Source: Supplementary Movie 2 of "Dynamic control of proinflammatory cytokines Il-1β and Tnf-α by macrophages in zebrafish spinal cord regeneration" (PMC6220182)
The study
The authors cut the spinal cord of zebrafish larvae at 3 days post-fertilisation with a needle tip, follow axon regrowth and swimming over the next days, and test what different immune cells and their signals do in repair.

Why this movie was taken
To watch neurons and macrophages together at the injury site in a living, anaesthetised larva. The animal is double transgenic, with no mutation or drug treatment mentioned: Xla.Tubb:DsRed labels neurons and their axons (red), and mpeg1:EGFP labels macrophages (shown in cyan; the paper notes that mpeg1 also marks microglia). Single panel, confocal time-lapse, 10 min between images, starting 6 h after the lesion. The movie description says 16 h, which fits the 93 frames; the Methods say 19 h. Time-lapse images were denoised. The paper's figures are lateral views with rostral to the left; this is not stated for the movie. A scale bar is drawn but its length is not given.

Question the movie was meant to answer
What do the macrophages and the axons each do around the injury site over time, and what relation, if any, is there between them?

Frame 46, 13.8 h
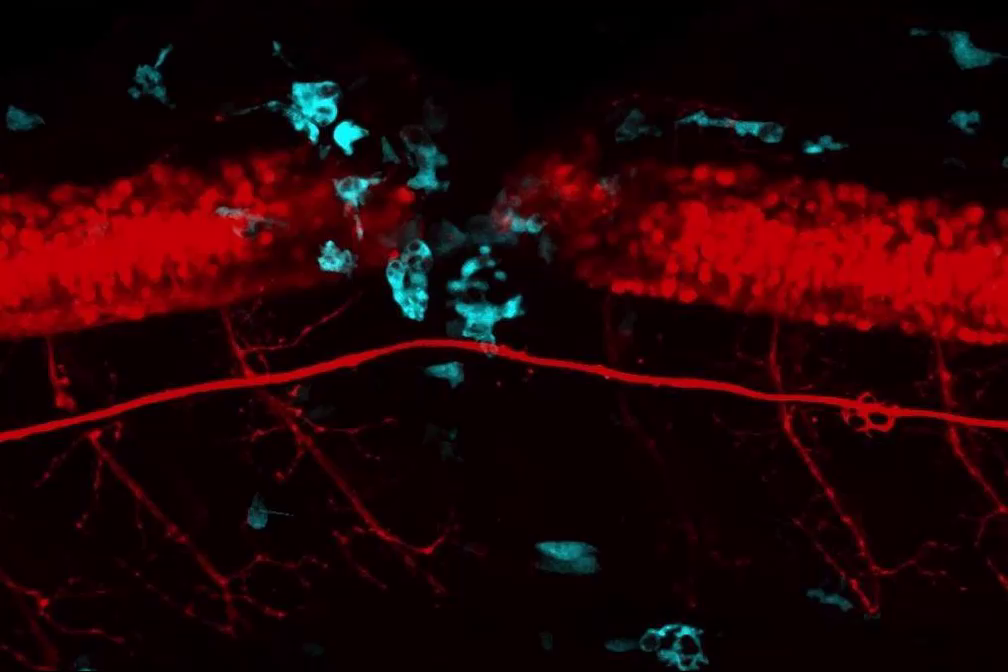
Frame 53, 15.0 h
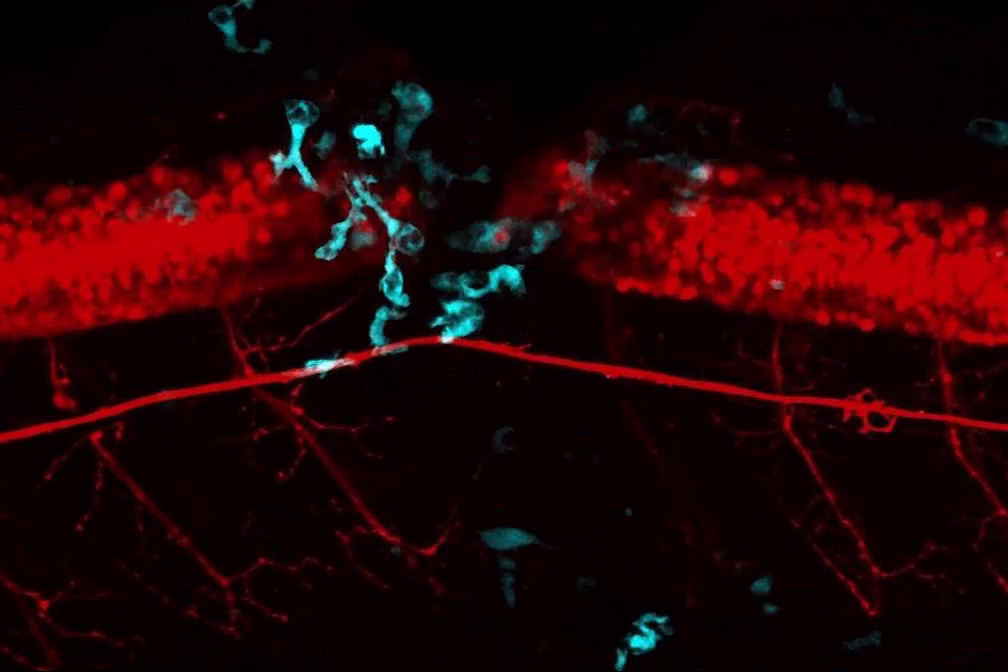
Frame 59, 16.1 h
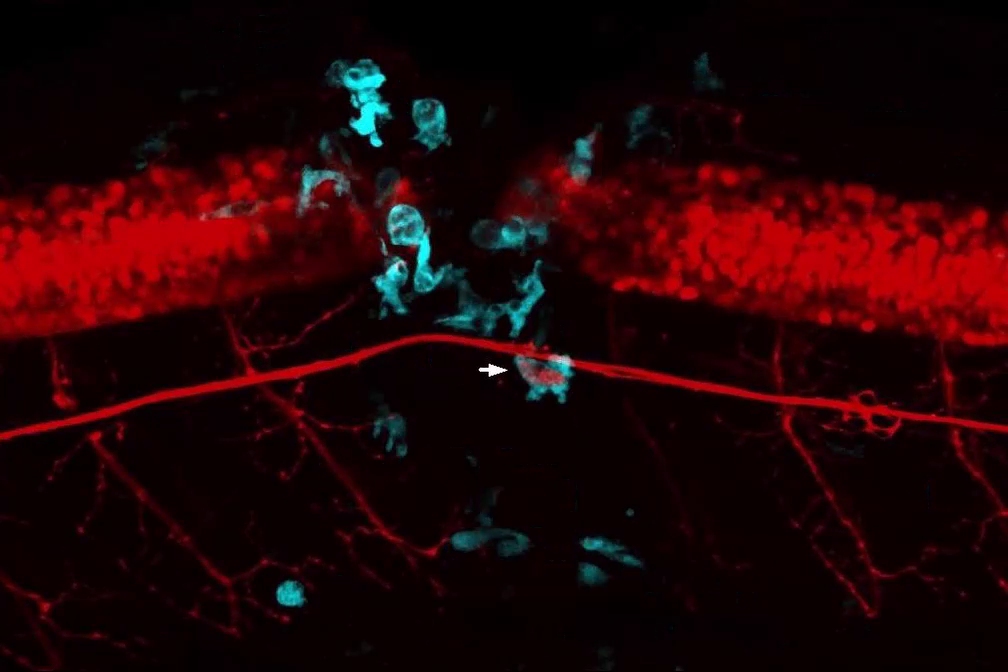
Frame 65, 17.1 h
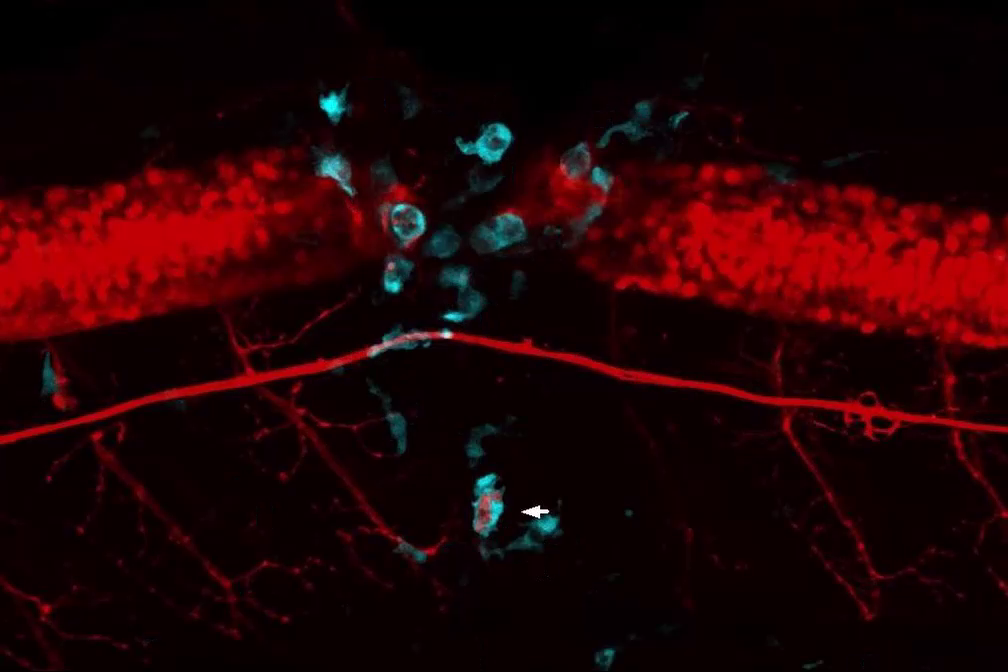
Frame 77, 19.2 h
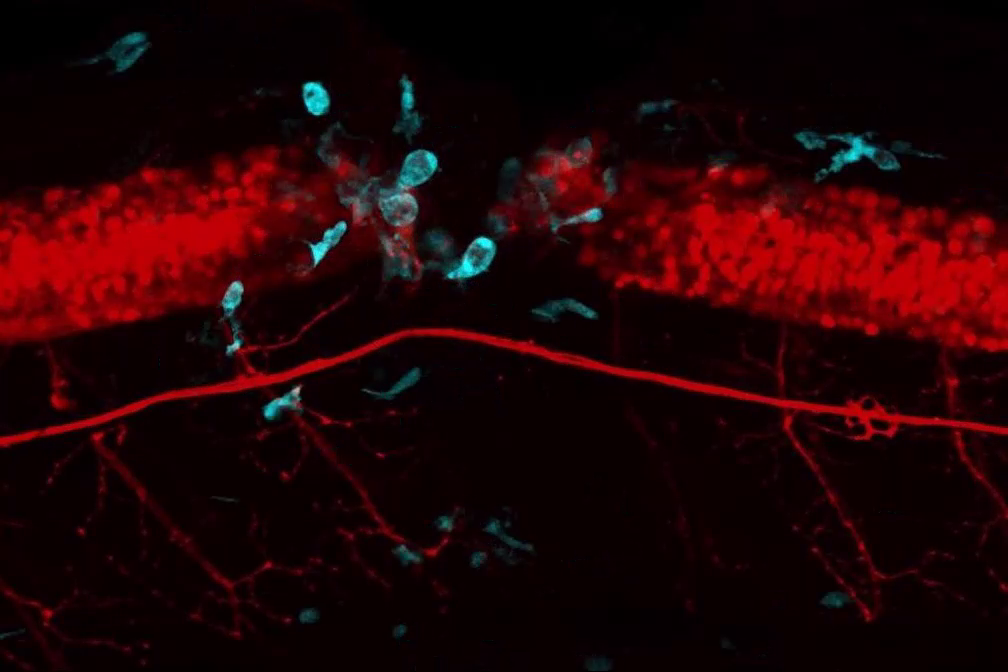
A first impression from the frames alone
The spared DsRed body changes from a compact sphere to a larger, lobed, process-bearing structure before the strand appears. The body is a small sphere through about 13 h. From about 14.2-15.9 h it looks larger and lobed, by 16.4-17.0 h it tapers dorsally and ventrally, and the strand then descends from its position by 20.6 h. Enlargement and branching do not fit a corpse being cleared. They fit a living neuron or swollen axon end that resumes growth after a long stall. Many macrophages touch it without removing it. Fusion with nearby DsRed debris, or axons arriving from behind, could also produce the larger shape.

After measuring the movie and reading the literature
Stalled nerve-cell-like body gains fine processes after injury
One small, bright nerve-cell-like body at the cut end of a fish larva's spinal cord stays much the same for hours and then gains fine processes, which fits ordinary delayed regrowth, but a later nerve strand nearby could not be traced to it.

What could not be shown comes first. This is one body in one animal, the paper's other movie has no neuronal label, and nothing here reports whether the body is alive or whose processes surround it. The one test of origin that the movie allows came out against the first reader: the strand brightens first in its middle (y 230-250, frames 72-74) and last just below the body (frame 83). Macrophages often hide that link, so growth from the body is not excluded.

What is seen is still real. After the cut, a bright DsRed body sits at the edge of the first stump and changes little for about 40 frames (192-228 px2). It was not a bare sphere: by eye, frames 5-9 and 15 show a thin process with a swollen end. From frame 41 the connected outline grows, to 926 px2 by frames 67-70. Yet the core's width is nearly constant and its flux rises only about 13-25%. Most of the gain is attached or overlapping material, and haze in the stump, peaking at frames 41-48, explains part of it. The firmer change is a spike that points dorsally into the gap from frame 59, in tissue dark for 58 frames. It doubled at this body and at 0 of 9 other exposed DsRed spots, though those lie in crowded cord. The authors' Supplementary Fig. 6B shows it too, unlabelled. Its time stamps run about two hours earlier than the movie labels used here.

Macrophage signal lies within 14 px of the body in 39 of 70 frames, without removing it before frame 70. Two pieces of loose debris were carried off, but a third small speck also stayed, so endurance alone does not prove life. During frames 71-83 macrophages cover the body and its identity is lost.

The best reading is a surviving neuron or sealed axon end that stalls and then bears some new processes (0.55). Axons arriving from behind and overlapping it are close behind (0.33): another streak in the stump and the opposite stump grow in the same hours. A corpse is unlikely (0.09).

Such behaviour is expected. Cut Mauthner axons in larvae seal, pause and sprout in many directions by 13-15 h, and this lesion has a known 12 h lag before axons enter. What is left as new is one unlabelled example beside macrophages. That it seeds the strand is unsupported.

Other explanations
(a) Axons from behind pass or wrap a largely unchanged body and merge in projection: 0.33. For: small core change, haze rising first, strand filling from the middle and the body link last, another streak at x~358 brightening from frame 50 to 68, opposite gap signal 13 -> 42. Against: the spike starts at the body and lies in tissue with no other DsRed. (b) Corpse or debris, with or without fusion: 0.09. For: round, bright; one other speck also persists. Against: no decline over ~11 h, process-bearing; fusion should raise core flux more than the 13-25% seen. (c) Artefact alone (compression, focus, display): 0.03; still figure agrees. Separate question of fate: engulfed or moved under macrophages in frames 71-83, about 0.2; compatible with any of the above. For: site 171 -> 85. Against: DsRed strand top near the same site from frame 84.

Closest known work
Nearest: PMC6531543 (opened). Larval zebrafish Mauthner axon, laser cut: stump retracts and seals within 1 h, sprouts in many directions by 13-15 h, then corrects. Same: stall then multidirectional processes over similar hours. Differs: an identified axon, laser lesion, no macrophages. PMC5526933 (opened): same lesion and reporter; little regrowth before 12 h, then growth cones and fascicles enter. Differs: no single body followed in the passages read. PMC6220182 (opened): source. PMC4437044 (opened): mouse axon dieback, a contrasting outcome. PMC9489991 (opened): nothing specific. Left as new: only this one body's persistence near macrophages and its late processes after a needle lesion; a role in the strand is not shown.

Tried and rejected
Whole-body enlargement: not supported, core change small. Strand descending from the body: filling order came out against. Haze as the sole cause: rejected for the spike, not for the early ventral growth. Persistence as proof of life: dropped, another speck persists too. Automated early-process length: failed to isolate it. Red inside macrophages as engulfment: unusable because of chroma bleed. Soma-size comparison: inconclusive. Repeated frames, saturation: none. Ten literature searches found no earlier report of a spared body seeding a bridge, in titles and abstracts of open papers only.

